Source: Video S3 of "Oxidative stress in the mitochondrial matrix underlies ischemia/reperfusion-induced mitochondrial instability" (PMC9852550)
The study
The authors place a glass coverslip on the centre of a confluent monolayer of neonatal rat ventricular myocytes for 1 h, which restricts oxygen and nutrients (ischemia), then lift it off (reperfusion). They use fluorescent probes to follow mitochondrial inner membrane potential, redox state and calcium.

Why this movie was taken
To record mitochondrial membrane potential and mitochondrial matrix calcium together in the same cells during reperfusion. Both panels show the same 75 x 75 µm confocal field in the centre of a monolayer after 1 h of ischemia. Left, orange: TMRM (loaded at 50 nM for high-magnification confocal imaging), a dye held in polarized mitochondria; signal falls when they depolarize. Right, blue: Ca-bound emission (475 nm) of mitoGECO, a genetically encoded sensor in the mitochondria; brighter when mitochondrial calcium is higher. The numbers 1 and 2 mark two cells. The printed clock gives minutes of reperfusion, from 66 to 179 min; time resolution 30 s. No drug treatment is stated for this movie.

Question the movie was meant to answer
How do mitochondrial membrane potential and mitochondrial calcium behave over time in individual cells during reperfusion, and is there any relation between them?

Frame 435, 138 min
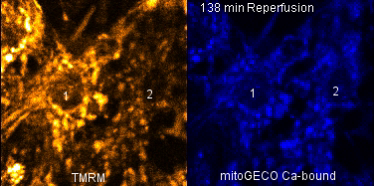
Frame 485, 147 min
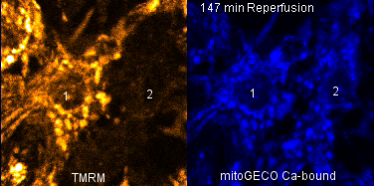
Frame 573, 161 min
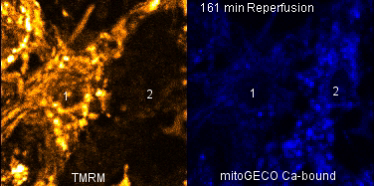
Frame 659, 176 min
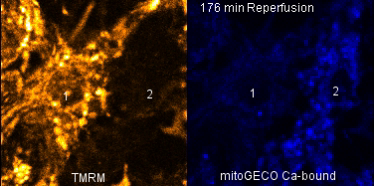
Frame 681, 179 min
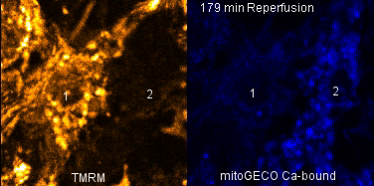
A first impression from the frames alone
Depolarized mitochondria keep a high calcium signal in discrete grains for over 30 min. Frames: TMRM in cell 2 is almost gone by about 146 min and does not return, yet Ca-bound mitoGECO stays bright in the same compact grains to 179 min, falling only slightly. Cell 1 in the same field drops to near its starting level, so focus and bleaching do not explain the contrast. Known: the potential drives uptake, and Na/Ca exchange export is slowed by depolarization. Inference: calcium is trapped by failed efflux or precipitated with phosphate, or cytosolic calcium is so high that open pores hold the matrix at that level. The sensor protein has not dispersed, so gross matrix rupture is unlikely in these grains.

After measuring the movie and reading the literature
Calcium signal outlasts mitochondrial voltage in dying heart cell
In the one heart cell of this movie whose mitochondria lose their voltage for good, the calcium signal in them lasts over 30 minutes; the paper already plots this in two cells, and why it happens (a leaky, calcium-flooded cell, trapped calcium, or a sensor that no longer responds) is untested.

What keeps calcium in these mitochondria is untested: the movie has one calcium emission, no cytosolic calcium, no membrane dye and no chelation after collapse. What follows about cause is inference.

What is seen is solid but small: one cell. Cell 2's mitochondria depolarize by about 146 min and do not recover, while 53 of 55 grains keep at least 40% of their calcium-bound signal 30 min later (median 88%); 59 grains of polarized cell 1 keep a median of 17%. Grain pattern persists, and drift, clipping and duplicated frames do not explain it.

The source paper already plots this. Figure 6C, the behaviour cell 2 is said to exemplify, shows the two-emission ratio stepping up at collapse and staying high to 180 min; Figure 6D shows a second cell, giving 3 of 3 clusters in 2 of 2 cells. Figure S1 corrects the first reader in one respect. After contracture both emissions fall, and the authors conclude that sensor leaves the cell. Brightness drops by roughly a third to two thirds in the plotted clusters, in one nearly to its starting level. So the sensor that remains reads calcium-bound, but much of it goes, and 'only slightly' does not generalize.

The most likely cause is ordinary: a contractured, overloaded, probably dying cell whose mitochondria equilibrate with high calcium. The step up at collapse suggests entry, not simple retention. Against this, a cytosolic sensor in another cell falls after collapse (Figure 6F).

The trapping idea has its own contrary evidence. In Figure 2C-D mitochondrial calcium falls after collapse in 2 of 2 cells during ischemia, so loss of potential is not enough to hold calcium, although sensor and acidity differ. Rabbit myocytes in reperfusion, and palmitoylcarnitine-treated cells given an uncoupler, also lose matrix calcium. A sensor that no longer responds remains a serious rival.

One detail I did not find described: the blue glow over nucleus 2 falls late, midpoint about 159.5 min, in 9 of 9 sub-blocks, while neighbouring grains decline slowly. It could be sensor escaping through a leaking membrane, or falling cytosolic calcium. A control weakens it: nucleus-to-surround ratio in surviving cell 1 also drifts, from 0.88 to 0.44. With one nucleus, it is a lead only.

The observation is confirmed, already plotted, and probably a feature of late cell death. Recording both emissions with a membrane-impermeant dye, then chelating external calcium after collapse, would separate the readings.

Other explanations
(1) True trapping by failed efflux or phosphate buffering, about 17%. For: Fig. 6F cytosolic fall after collapse (other cell); nuclear signal falls while grains hold (one cell). Against: ratio rises at collapse; and in the same laboratory's ischemia data mitochondrial calcium falls at or soon after collapse in 2 of 2 cells (Fig. 2C-D), so loss of potential alone does not hold calcium. That comparison uses another sensor and acid, ischemic conditions. Buffering untested. 
(2) Sensor that no longer responds or is shifted by pH in a dead matrix, about 20%. For: ratio flat for 30 min, no chelation or calibration, much sensor lost. Against: its plateau is near the level reached before collapse, though the step up at collapse could itself be a pH or spectral shift. 
(3) Autofluorescence or TMRM optics, about 8%. Against: blue rises at 105-118 min, well before TMRM collapse; losing TMRM quenching should raise 550 nm, which falls. For: in S1E residual brightness is near the starting level, where background weighs most on a ratio. 
(4) Focus, drift, bleaching, clipping, repeated frames, under 5%: cell 1 and the top-left cell return near baseline in the same frames.

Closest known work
PMC9852550 (source, opened) is nearest: same movie, same persistence plotted as a ratio, sensor loss noted. Left over: an explanation for the persistence, and the late nuclear loss, seen in one nucleus. PMC8212865 (opened, passages): rabbit myocytes, simulated I/R with Mitycam and TMRM; mitochondrial calcium DECLINES below baseline over 3 h; differs in direction, sensor, cell and model. PMC7589681 (opened, passages): palmitoylcarnitine-treated cardiomyocytes show overload, hypercontracture, then dye loss by membrane rupture; FCCP makes mitochondrial calcium fall steeply. PMC5765001 (opened, passages): Na/Ca exchange loads then unloads depolarized mast-cell mitochondria; physiological. PMC7281443 (opened, passages): theory of calcium salts in the matrix. PMC6627395, PMC4255825 (opened, passages): overload or MPT in I/R, no paired post-collapse trace seen. PMC9456557 (opened, passages): GEM-GECO spectra; no affinity or pH value I could use.

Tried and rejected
Mask selection bias: pre-collapse mask gives the same direction. Drift/focus: shift and autocorrelation stable. Saturation at most 1.1%. Swelling or dispersal: no width change at this resolution. A grain step at the nuclear loss time: fits for brighter pixel classes were degenerate, smooth decline only. Stray light from the grains as sole cause of the nuclear change: unlikely, since nucleus/perinuclear ratio nearly halves, but the cell 1 control drifts by a similar amount, so I no longer use it as strong evidence of membrane leak. Other collapsing cells: a block map found over-70% TMRM loss almost only in cell 2's territory, so no second cell to count. Per-grain end/base ratios unusable: some baselines are near background.

